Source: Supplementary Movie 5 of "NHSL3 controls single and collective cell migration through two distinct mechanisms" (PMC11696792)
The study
The authors ask what NHSL3, a Nance-Horan syndrome family protein, does in the migration of single cells and of cell sheets, using MCF10A cells, an untransformed human breast epithelial line, with or without CRISPR/Cas9 knock-out of NHSL3.

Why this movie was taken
It is part of the wound healing assay. Monolayers on fibronectin face a cell-free gap made by lifting an insert. Phase contrast images (10x objective, every 10 min) were analysed by particle image velocimetry (PIV), so no cells or fluorescent markers are shown. Left panel: parental cells (Par); right panel: NHSL3 KO. In each panel the sheet is on the left and the gap, uniform dark blue, on the right. Colour gives local speed, from 0 (dark blue) to 6 µm/frame (dark red); arrows are displacement vectors. PIV windows are about 24 µm, with fields averaged over 4 frames (40 min). Clock in h:min after insert lifting, 00:00 to 15:30. Scale bar 100 µm.

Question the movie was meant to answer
Does loss of NHSL3 change the speed or direction of cell movement at the wound edge or deeper in the sheet, and how does this evolve over time?

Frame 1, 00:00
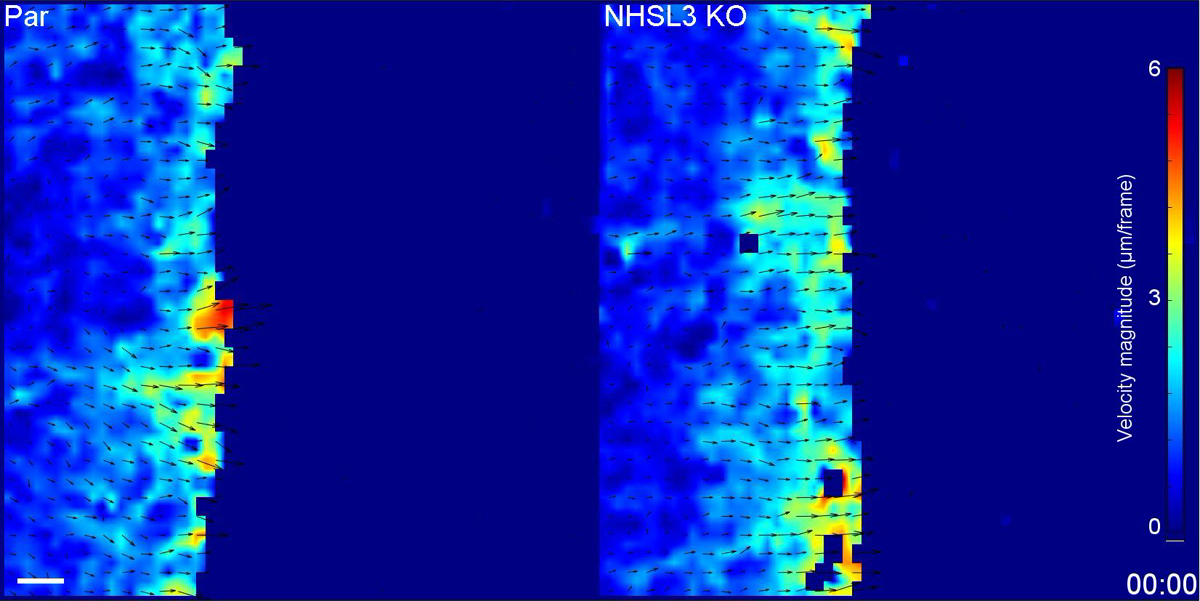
Each panel maps motion in an MCF10A breast epithelial sheet, where cells adhere to fibronectin through integrins and to one another through cadherin junctions. In such epithelia, cells facing free space extend Rac- and Arp2/3-driven lamellipodia and pull on the matrix, while junctional forces and polarity cues recruit the rows behind them. Proteins of the Nance-Horan family are linked to the WAVE machinery that activates Arp2/3, so losing NHSL3 could alter protrusion at the margin, coordination between cells, or both. The map records only the resulting motion, not lamellipodia or junctions.

Both sheets have already begun to respond to the gap. Marginal cells mostly move at 2-3 µm/frame (12-18 µm/h), with vectors pointing into the gap, while deep cells, still confined by neighbours, largely stay below about 1 µm/frame. As each field averages 40 min, this is an early response rather than an instant. Parental cells show a patchy edge, with one group exceeding 5 µm/frame, perhaps an emerging leader group. In the knock-out, directed motion reaches somewhat deeper, roughly 250 against 150-200 µm, and is well aligned, so NHSL3 is not required to start moving toward the gap. One early field cannot establish a genotype difference.

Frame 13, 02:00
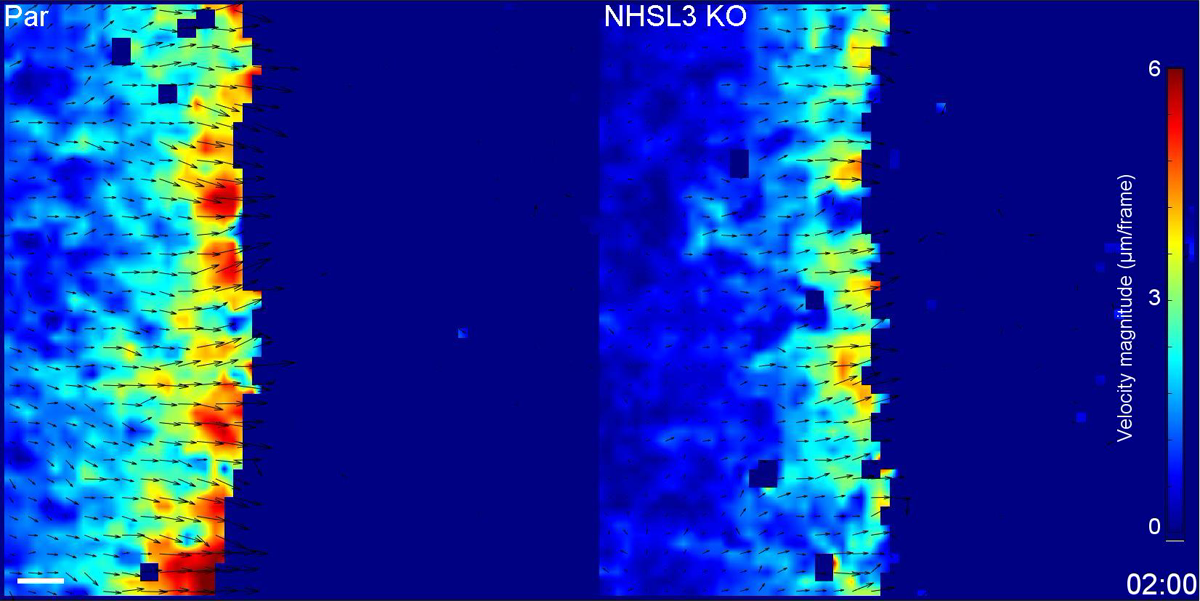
Parental cells are speeding up along their margin, and NHSL3 knock-out marginal cells quicken less. Averaged over these two hours the margins move at about 3.2 and 2.7 µm/frame, and by 02:00 fast groups at 4-6 µm/frame line most of the parental edge, so the single early hotspot was not a unique leader.

Recruitment of the rows behind has not yet clearly separated. Motion above about 2 µm/frame typically spans some 150 µm in both sheets. At 02:00 it reaches roughly 280 µm in parental cells and 130 µm in the knock-out, but ten minutes earlier the knock-out was the deeper, at about 220 against 165 µm. Mechanical relay, in which cells pulled through their junctions polarise and move in turn, is a likely route for inward spread, yet a step of over 100 µm within one frame is probably too quick for it. A stage shift may add to it, as to the surge shared by both sheets at 01:00 and then lost. NHSL3 may help reinforce protrusion at the margin, though starting density could also differ. Both edges have advanced about 50 µm, so gap closure has not diverged.

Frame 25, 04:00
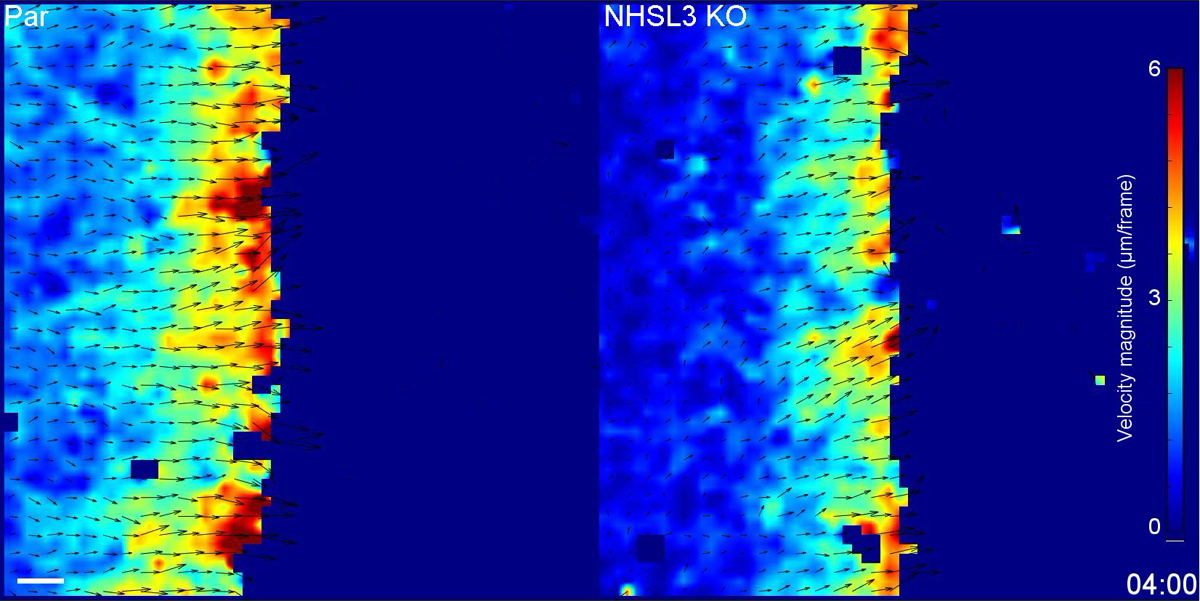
Both sheets keep advancing, and parental cells now draw in more rows than the knock-out, which is recruiting followers too, only more gradually. Averaged over these two hours, motion above about 2 µm/frame spans some 240 µm in parental cells and 190 µm in NHSL3 KO cells, up from about 150 µm in both, while the margins move at about 3.7 and 3.2 µm/frame. Knock-out marginal groups reach 4-5 µm/frame at 04:00, so pull-and-follow relay still works without NHSL3.

Parental motion is less steady: by 03:20 its margin had fallen to about 3 µm/frame, level with the knock-out, then rose to nearly 5 at 03:40. That rise also lifted deep cells by over 1 µm/frame at once, faster than a relay would probably spread, so residual stage drift likely contributes. Likewise, the knock-out's oblique vectors flip along the edge between 03:40 and 04:00, arguing against true steering. Even among the calmer fields, however, the parental band is the deeper, near 205 against 155 µm.

Edge advance, less sensitive to such jumps, is about 60 µm for parental and 45-50 µm for knock-out, at most a modest difference so far.

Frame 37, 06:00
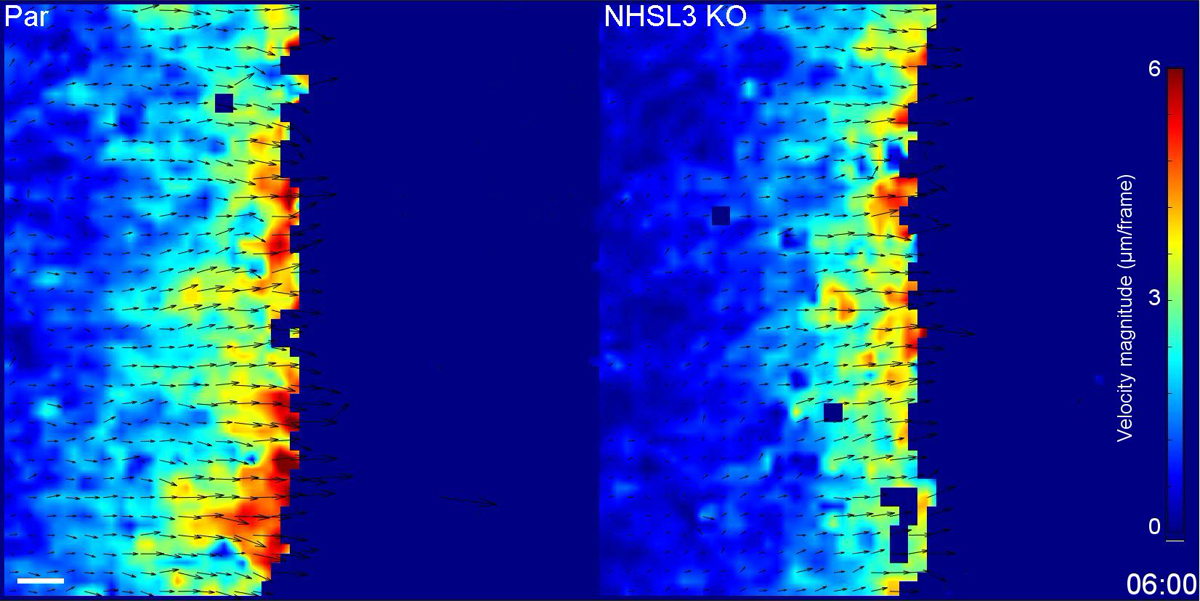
Both sheets are migrating collectively, and NHSL3 loss still does not slow closure at this stage: each edge gained roughly 45 µm, so the slight parental lead at 04:00 has not grown.

The parental sheet differs more in depth. Motion above about 2 µm/frame now typically spans some 330 µm in parental cells against about 205 µm in the knock-out. Deep parental speeds and oblique vectors rose and fell together, probably partly drift, but even the calmer fields give about 270 against 190 µm. Relay thus continues in both and reaches farther with NHSL3, although density could also explain it.

Fast groups persist along both margins for much of these two hours, consistent with leader-like traction. The strongest parental group lies where the edge lagged and is catching up, while the knock-out's forms no finger, suggesting neighbours restrain or keep pace with it. From about 04:40 motion can no longer be followed in a patch of the knock-out margin near one end, perhaps because cells there round up or loosen, or simply because tracking fails.

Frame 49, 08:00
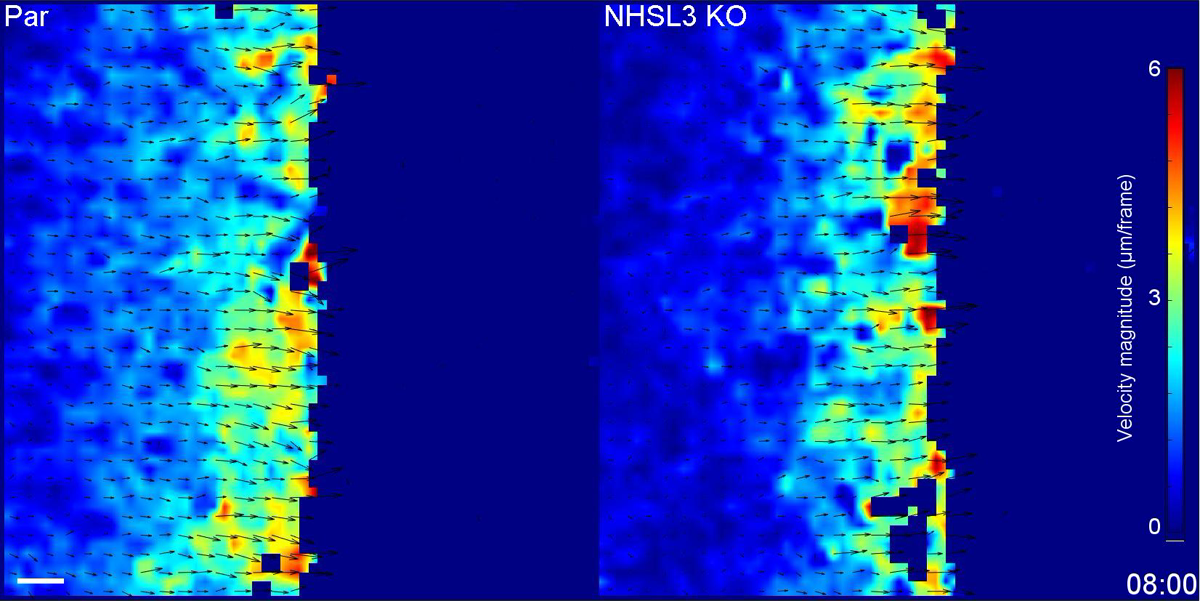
The parental sheet is now relaxing some of its deep recruitment, while the knock-out holds a constant depth. Motion above about 2 µm/frame narrows in parental cells from about 330 to roughly 265 µm over this interval, and to about 235 µm at 08:00, as marginal speeds swing and ease to about 3 µm/frame. In the knock-out the band stays near 205 µm deep, its inner boundary moving forward with the edge, and cells behind fall to about 1 µm/frame. Parental cells remain more mobile farther back, at roughly 1-1.5 µm/frame. Junctional relay without NHSL3 probably damps over a shorter distance, though denser packing could also hold back deep cells.

Closure has not diverged: both edges gained about 50 µm. The strong parental group faded after its lagging end had partly caught up, fitting local traction that eases as the margin straightens. In the knock-out, one slow patch stays in place while its neighbours advance, perhaps an immobile cell or attached debris that the sheet flows around.

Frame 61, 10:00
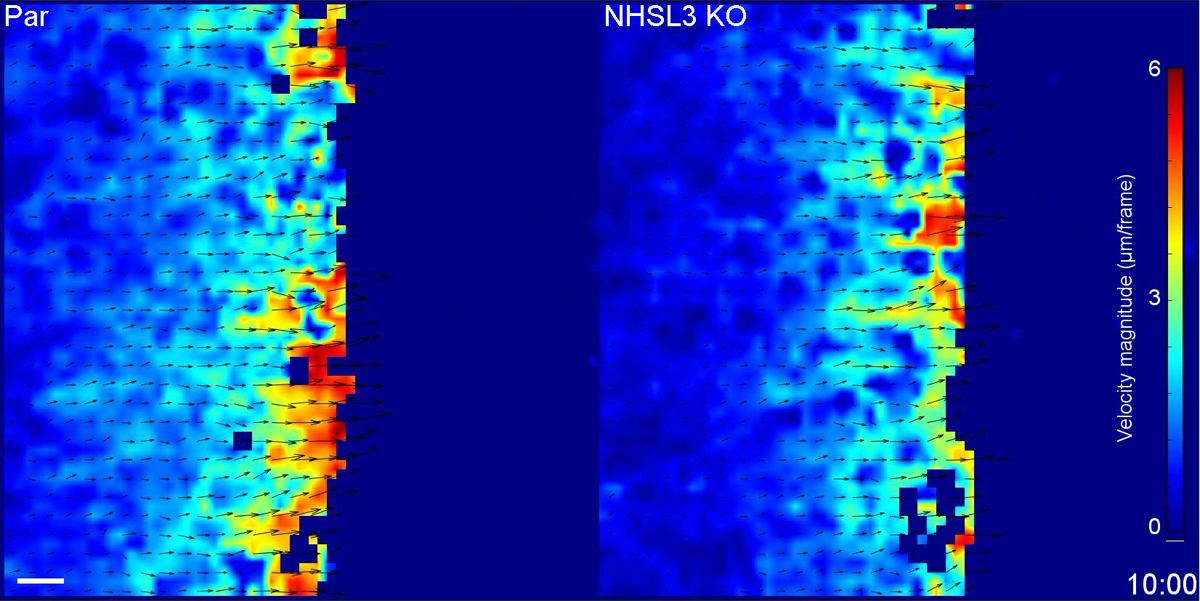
Both sheets pass through a quieter phase, within which the parental margin concentrates its drive in one group while knock-out cells advance with briefer, more scattered bursts. Mean marginal speed eases to about 3.2 µm/frame in parental cells and 3.0 in the knock-out, and motion above about 2 µm/frame shrinks to roughly 205 and 165 µm deep, so the two sheets come closest here.

From 09:00-09:20, parental cells along some 300 µm of edge sustain roughly 4-6 µm/frame while the margin toward the far end runs near 2-3, and rows behind the group move the same way. This fits shared traction among junction-coupled cells. They sit at the leading part of the margin, beside a still lagging end, so straightening alone no longer explains the rise and fall of such groups.

Knock-out edge speeds dip by 09:40, mostly to 2-3 µm/frame, then partly recover. Less persistent protrusion without NHSL3 is possible, but not tested here. Its sheet's vectors tilt one way then the other, suggesting some drift rather than steering, but the immobile patch, unmoved as the front passed on, stays below about 0.4 µm/frame, so drift there is small. That also supports a fixed obstacle.

Edge gain is about 50 µm in both.

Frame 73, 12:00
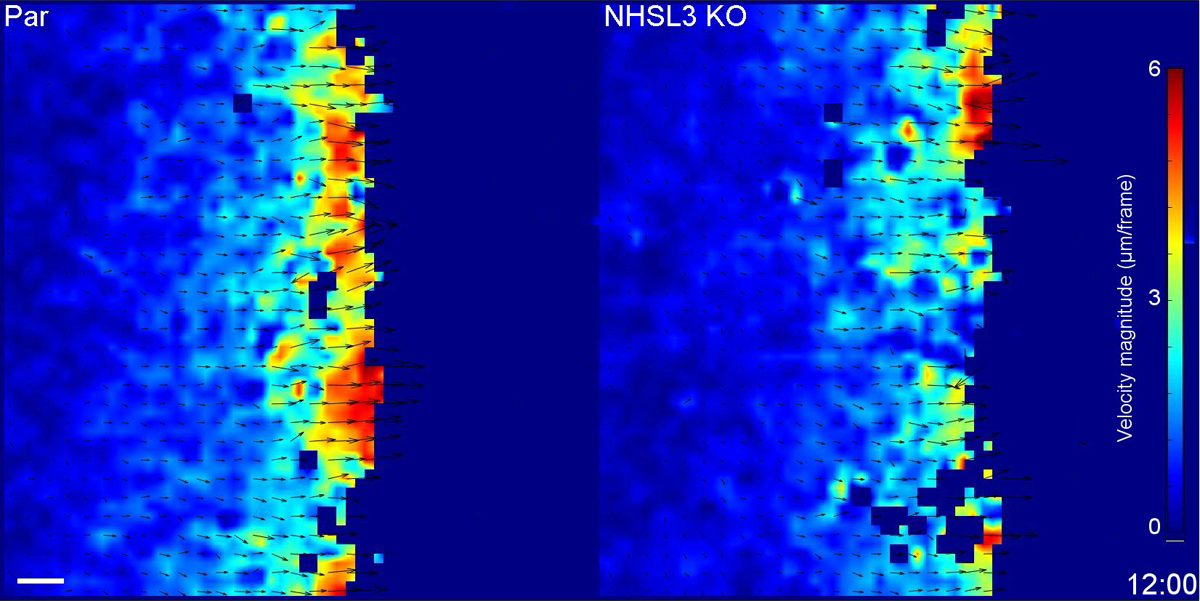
The parental margin is broadening its drive around a leader group that has held, while the knock-out margin still works in local bursts. After a lull in both sheets at 10:20, when marginal means fell to about 2.5 µm/frame, the parental group still keeps roughly 4-6 µm/frame and now forms a blunt bulge about 30 µm ahead of its neighbours. From 11:00, adjoining edge cells also speed up, until most of the margin runs at about 4 µm/frame or more. This fits sustained lamellipodial traction with junctions recruiting cells sideways, though neighbours may simply have activated independently.

Knock-out cells surge along the edge at 11:00, but deep speeds rise in both sheets then, and the fixed knock-out patch also quickens slightly, so a little drift probably contributes. By 12:00 one strong group stands out, while much of the remaining edge falls to 1-3 µm/frame. The invalid windows near one end have spread and opened onto the gap, perhaps marking loosened cells or failed tracking; one backward vector at their border is probably a tracking error.

Motion above about 2 µm/frame typically spans some 225 µm in parental cells but only about 120 µm in the knock-out, whose band has thinned. The parental edge gains about 60 µm and the knock-out 40-45, so a closure difference is beginning to open.

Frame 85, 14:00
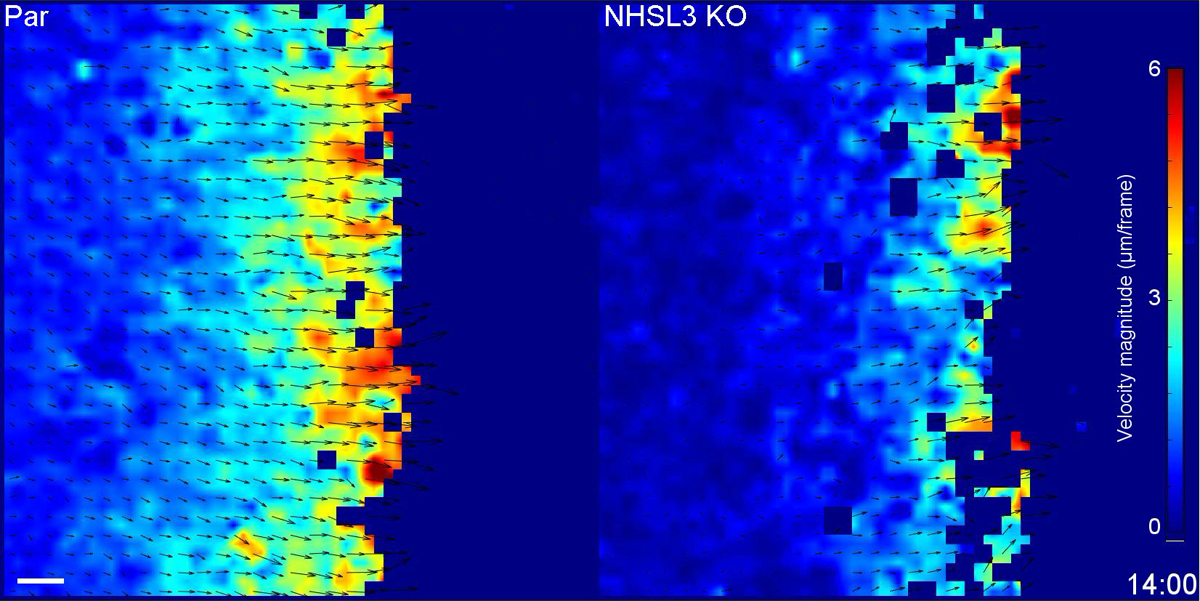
The parental sheet is moving as a deeper unit again, while drive in the knock-out stays in a few groups near its edge. Motion above about 2 µm/frame in parental cells typically spans about 310 µm, up from some 225 µm; in the calmer fields, 12:40 and 13:40, it deepens from about 235 to 270 µm. This suggests the sideways-broadened pull is now reaching more rows through junctions. At 14:00 it spans about 350 µm, but the deep vectors have swung obliquely since 13:20, so drift probably inflates that figure. The parental bulge persists, though its speed has eased from a 12:20 peak.

Knock-out fast motion typically spans about 145 µm, with nearly still cells behind. One marginal group nevertheless persists through most of the interval at about 4 µm/frame, and a second is strong from 13:00, so sustained leader-like activity does not require NHSL3. The segment beside them lags, gaining about 35 µm against 40-45 µm at the groups, perhaps reflecting weaker lateral coupling. The parental edge gains about 60 µm against some 45 in the knock-out, so its lead has grown to roughly 40 µm. Separated moving windows ahead of the knock-out edge could be loosened cells or failed tracking.

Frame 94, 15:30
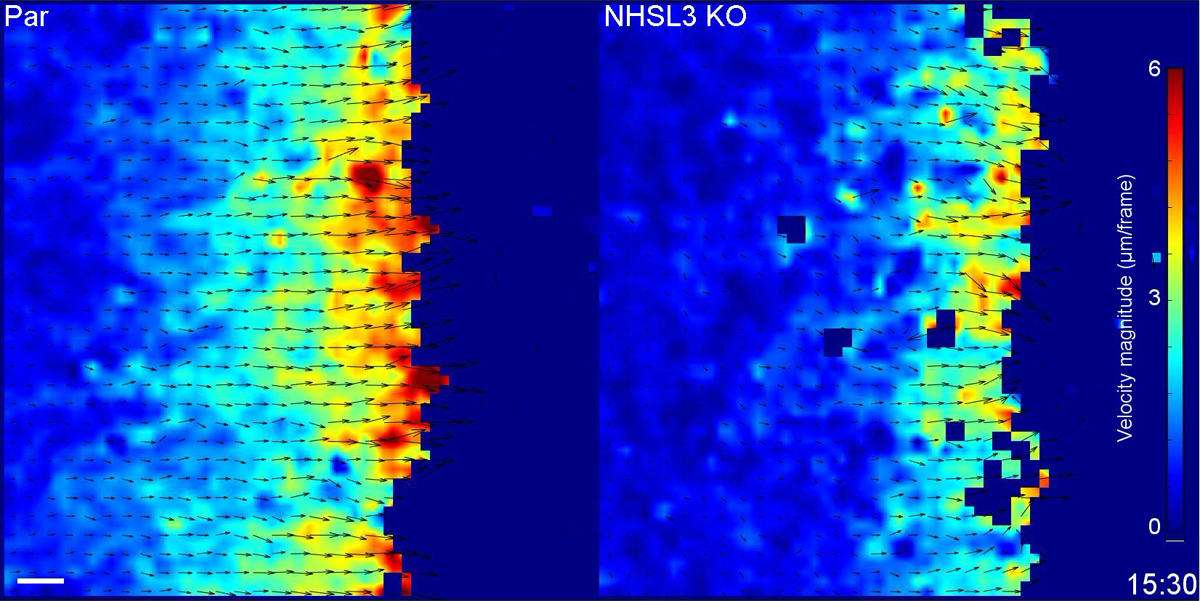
By the end, the parental sheet moves with coordinated pull along its margin and many rows deep, whereas NHSL3 knock-out cells concentrate their movement in a shallower band. The parental bulge keeps its lead at about 5 µm/frame, with peaks higher, and by 15:20 most of the margin beside it reaches 4-6. Parental recruitment is uneven: its band above about 2 µm/frame fell to roughly 190 µm at 14:20 and was about 255 µm at 15:00, so the deepest fields are not a steady state. The jump to about 400 µm over the last two fields probably also includes drift.

Knock-out fast motion spans typically 185 µm and about 230 µm at 15:30. It surged at 14:20-14:40, briefly as deep as or deeper than the parental band, so these cells can recruit rows without NHSL3. Its active groups weaken and shift along the edge, and the lagging segment produces bursts of its own, so those cells can still generate traction. Tracking near the end of the margin partly reconnects with the sheet around 14:30-15:00 but fails again in places, leaving loosened cells undecided.

Both edges gain roughly 45 µm, so closure over this interval is similar. NHSL3 probably supports deeper coordination more than advance itself, but one field per genotype cannot exclude density effects.

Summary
MCF10A epithelial cells fill free space collectively: marginal cells pull on fibronectin, probably with Arp2/3-driven lamellipodia, and rows behind follow, probably through junctional pull. Both sheets were already moving into the gap at 00:00, with margins near 2.5 µm/frame and the knock-out's directed motion reaching slightly deeper. From 02:00 parental cells drew in more rows: between 04:00 and 06:00 motion above 2 µm/frame typically spanned about 330 µm, against 205 µm in the knock-out. Both then quietened, and at 08:00-10:00 the genotypes came closest, at roughly 205 and 165 µm. A parental leader group held from about 09:20, its neighbours sped up from 11:00, and deep recruitment rose again to some 310-335 µm after 12:00, while the knock-out band thinned to about 120 µm at 10:00-12:00 and recovered only to about 185 µm. Total edge advance was roughly 420 µm (parental) and 380 µm (knock-out). Neither panel shows a closed gap.

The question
Largely yes for this pair of fields. Loss of NHSL3 accompanies slower marginal motion (two-hour means 2.7-3.5 against 3.2-4.1 µm/frame) and, from 02:00, less motion deep in the sheet. Single fields swing, and the knock-out is sometimes as deep or deeper, as at 00:00, 01:50 and 14:20, but every two-hour average after 02:00 favours parental depth, even in the calmer fields. The gap is smallest at 08:00-10:00 and widest at 04:00-06:00 and after 12:00. Mean direction stays toward the gap in both; tilt shared across a sheet is probably drift. Closure differs by about 10%: a lead of some 15 µm by 04:00 that grows to about 40 µm between 10:00 and 14:00. In the paper's companion phase-contrast movie of other fields, two knock-out clones close their gaps no later than parental cells (about 12-13 h against 13-14 h), so slower closure is not a consistent effect. One mapped field per genotype, without density or rescue data, cannot establish that NHSL3 causes the difference in depth.

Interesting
First, knock-out cells advance the edge almost as far while the cells behind barely move. The front band must therefore supply the area by stretching, thinning or dividing, probably more than in parental sheets. I am fairly confident of the mismatch, but the map under-reports edge speed: both edges advance faster than their marginal windows move. Nuclear labelling, cell-area measurement and a proliferation block would test it.

Second, the parental leader group holds its lead for hours while activity spreads sideways, whereas knock-out groups shift or weaken late and the segment beside them lags. In other epithelial monolayers, a leader's territory is limited by how far forces are transmitted between cells (PMC6110746), so NHSL3 might support lateral coupling; confidence is low to moderate, since some knock-out groups also persist. Mosaic sheets, traction and junction-stress mapping, and NHSL3 re-expression would test this.

Third, tracking fails almost continuously from about 04:40 in one stretch of the knock-out margin, spreads at 11:00-14:00, and travels forward with the edge. Debris fixed to the substrate is therefore unlikely, unlike the separate patch that stays put; loosened or rounded cells carried with the margin, or failed correlation, could explain it, and confidence is low. The raw phase-contrast images of this field, E-cadherin staining and more fields would decide.

